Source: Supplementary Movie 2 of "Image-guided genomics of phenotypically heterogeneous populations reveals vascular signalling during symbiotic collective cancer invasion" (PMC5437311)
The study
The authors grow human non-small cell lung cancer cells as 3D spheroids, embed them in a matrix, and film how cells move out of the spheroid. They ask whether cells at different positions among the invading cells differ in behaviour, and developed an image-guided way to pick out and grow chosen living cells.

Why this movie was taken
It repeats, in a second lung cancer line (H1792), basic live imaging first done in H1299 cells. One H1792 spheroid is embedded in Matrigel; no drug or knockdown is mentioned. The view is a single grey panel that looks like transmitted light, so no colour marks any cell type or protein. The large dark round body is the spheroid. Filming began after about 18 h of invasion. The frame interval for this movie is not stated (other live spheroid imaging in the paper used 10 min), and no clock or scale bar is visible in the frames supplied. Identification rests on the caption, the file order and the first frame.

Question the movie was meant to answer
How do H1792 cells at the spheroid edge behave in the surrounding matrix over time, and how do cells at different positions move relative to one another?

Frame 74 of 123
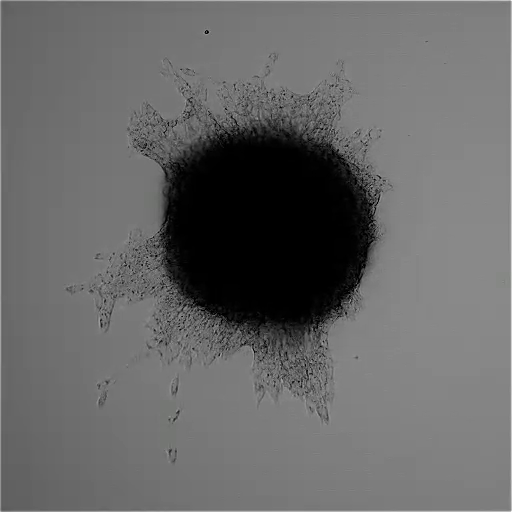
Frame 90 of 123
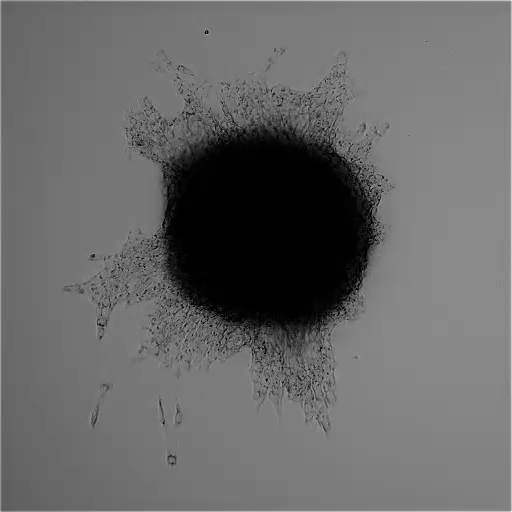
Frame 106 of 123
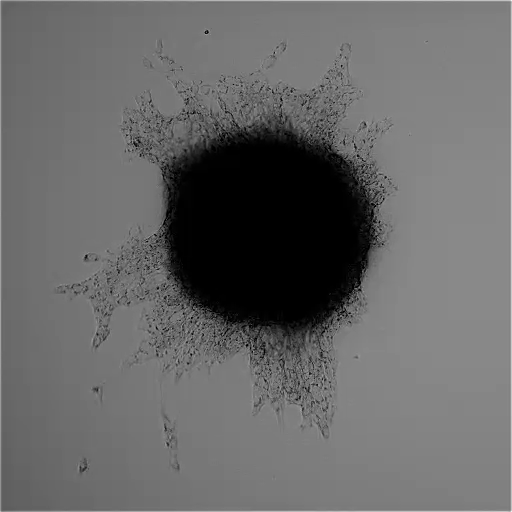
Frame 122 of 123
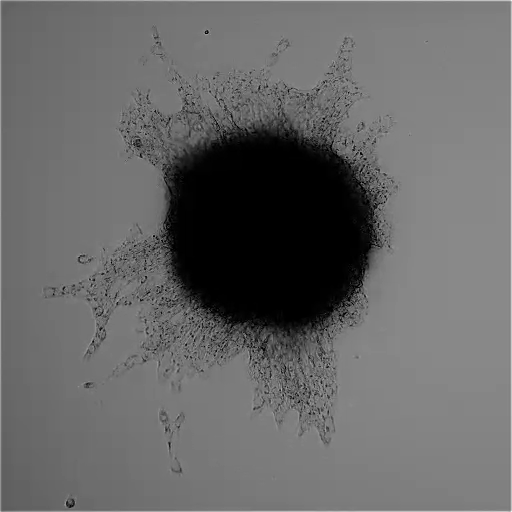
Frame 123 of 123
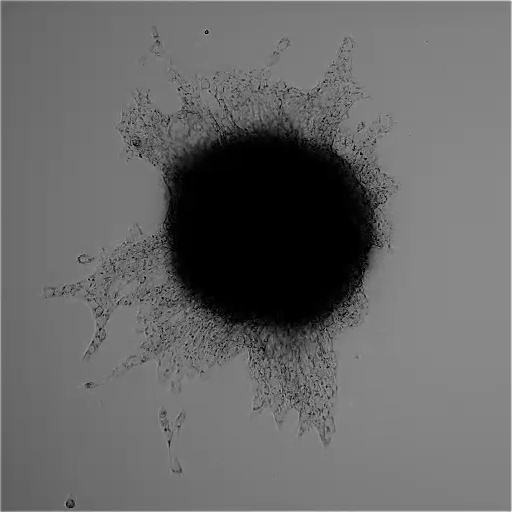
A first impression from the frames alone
A new strand retraces the line of a broken strand toward the cell left behind. Seen: after the strand breaks, the sheet edge behind it is blunt; a pointed strand later grows along roughly the same line, and the stranded body elongates in line with it at the end. Inference: the gel keeps a physical or adhesive memory of earlier invasion, so a lost link can be rebuilt. The stranded cell may also attract the strand by pulling on the matrix or by soluble cues. Reconnection would mean strand breakage is reversible.

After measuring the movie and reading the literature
Broken cancer-cell strand regrows along nearly the same line
In one event, after a strand of invading lung cancer cells snapped, its stump grew back close to the same line toward the cell left behind without being seen to touch it, much as the authors already describe, and whether the gel remembers the old path was not tested.

The tests that would show gel memory cannot be run on these files, and the one proxy available, a search for a lasting track, found none. What follows rests on one event.

In this H1792 spheroid a thin strand at the lower left invades, its tip cell rounds and apparently divides, and the strand snaps: a beaded thread is visible at frame 74 and gone by 76. The front cell leaves toward the bottom edge; a smaller body stays. From frame 91 on, the edge sends out a new strand. It is not drift: a debris spot barely moves. The new midline lies 3.4 px rms from the strand of frames 56-60, but distally 7-8 px from the strand of frames 61-66, at a shallower slope. It is a near-retrace, not an exact one.

Two parts of the first reading fail. The edge was not simply blunt: a stub survived and the strand grew from it. The stranded body first moved away, came partly back, and elongated only from frame 114-115, about 25-30 degrees off the strand. The movie ends without visible fusion.

The cause is untested. From the stub, straight outward is 136 degrees and the remnant lies at 139, so outward growth, retracing and homing almost coincide. Arms with no obvious detached cell ahead advanced as far or further. The averaged gap shows no track, though heavy compression limits that. The other clear break in this movie was not rebuilt on its own line. For some cue from the cell stand the late acceleration, 0.29 to 0.99 px per frame, and the sector's rank among the faster ones.

That contact can be rebuilt is seen at one site of one H1299 spheroid: three breaks, two rebuilt, the last not by the end. Another chain in that movie never followed its lost leaders. So rebuilding happens but is not a rule, and in H1792 I saw no completed contact with the spheroid in this movie.

The source paper already makes the main point. Citing this movie, it says H1792 follower chains progress toward detached leaders, "suggesting that the chain is attempting to re-attach"; Supplementary Fig. 1d shows contact. The overlap with the old line, and any memory, I did not find there. Path memory is established for single cells on flat patterns (PMC8257581).

Verdict: a partly confirmed, largely reported observation; ordinary re-extension of a surviving stub is most likely. A useful test needs strands whose old path curves away from both the radial direction and the stranded cell.

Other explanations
1) Physical or adhesive memory of the path (about 15%). For: overlap with the old line; residue left at (104,382). Against: no persistent track resolved in averages of frames 78-98; grey level across the line varies by only about 1 level, like compression structure, while the same profile shows the strand in frames 60-64 as a dip of up to about 10 levels; the radial course predicts the same line; the other clear break in this movie (frames 3-5) was not rebuilt on its line, the next strand starting about 10 px aside.
2) Attraction by the stranded cell, soluble or by pulling (about 20%). For: faster growth late; a round bystander cell nearby was ignored in H1299; the source paper reports a soluble leader factor for followers. Against: the strand advanced while the body moved away and the body's polarisation is late and misaligned; a detached H1299 pair was not pursued.
3) A thread that never fully broke (about 5%). For: beads at frame 74, residue later. Against: the gap is at background level in frames 76-100.
4) Drift, splice or focus artefact (<1%): excluded by the debris spot and continuity of the tip.

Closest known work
Nearest, opened: PMC5437311 (source; passages, Fig. 1, Supplementary Figs 1-2): same movie and same re-attachment reading. Left as new: only that the regrowth lies close to the old line (1 event), and the memory idea, which is untested.
PMC8257581 (passages opened): isolated MDCK, Caco2 and RPE1 cells on micropatterns leave fibronectin- and laminin-containing footprints that steer later movement back over visited ground. Same path-memory idea; differs in flat patterns, single cells, and controls this movie lacks.
PMC8375131 (not opened, abstract): says fibroblasts make matrix tracks that cancer cells follow; different cells, no broken strand.
PMC10980809 and PMC9110550 (not opened, abstracts): cells use microtracks or engineered channels in gels; no self-made track or reconnection.

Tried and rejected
Persistent track in time-averaged frames of the gap: none above compression structure, although the profile saw the old strand. First whole-front segmentation saturated and was discarded; in the redo isolated jumps of 33 px or more (81, 96, 144 degrees) look like detached cells joining the mask or edge errors and were not used. Tip-tracker fits before frame 76 were not used. Other break in the main movie (frames 3-5): the rear cell detaches too and follows nearly the first cell's line, but the next strand starts about 10 px aside; a faint thread between the sheet and the lower cell group in frames 102-110 is ambiguous. Searches for leader-cell fibronectin micropatterning returned nothing on point; literature is limited to the open-access index.

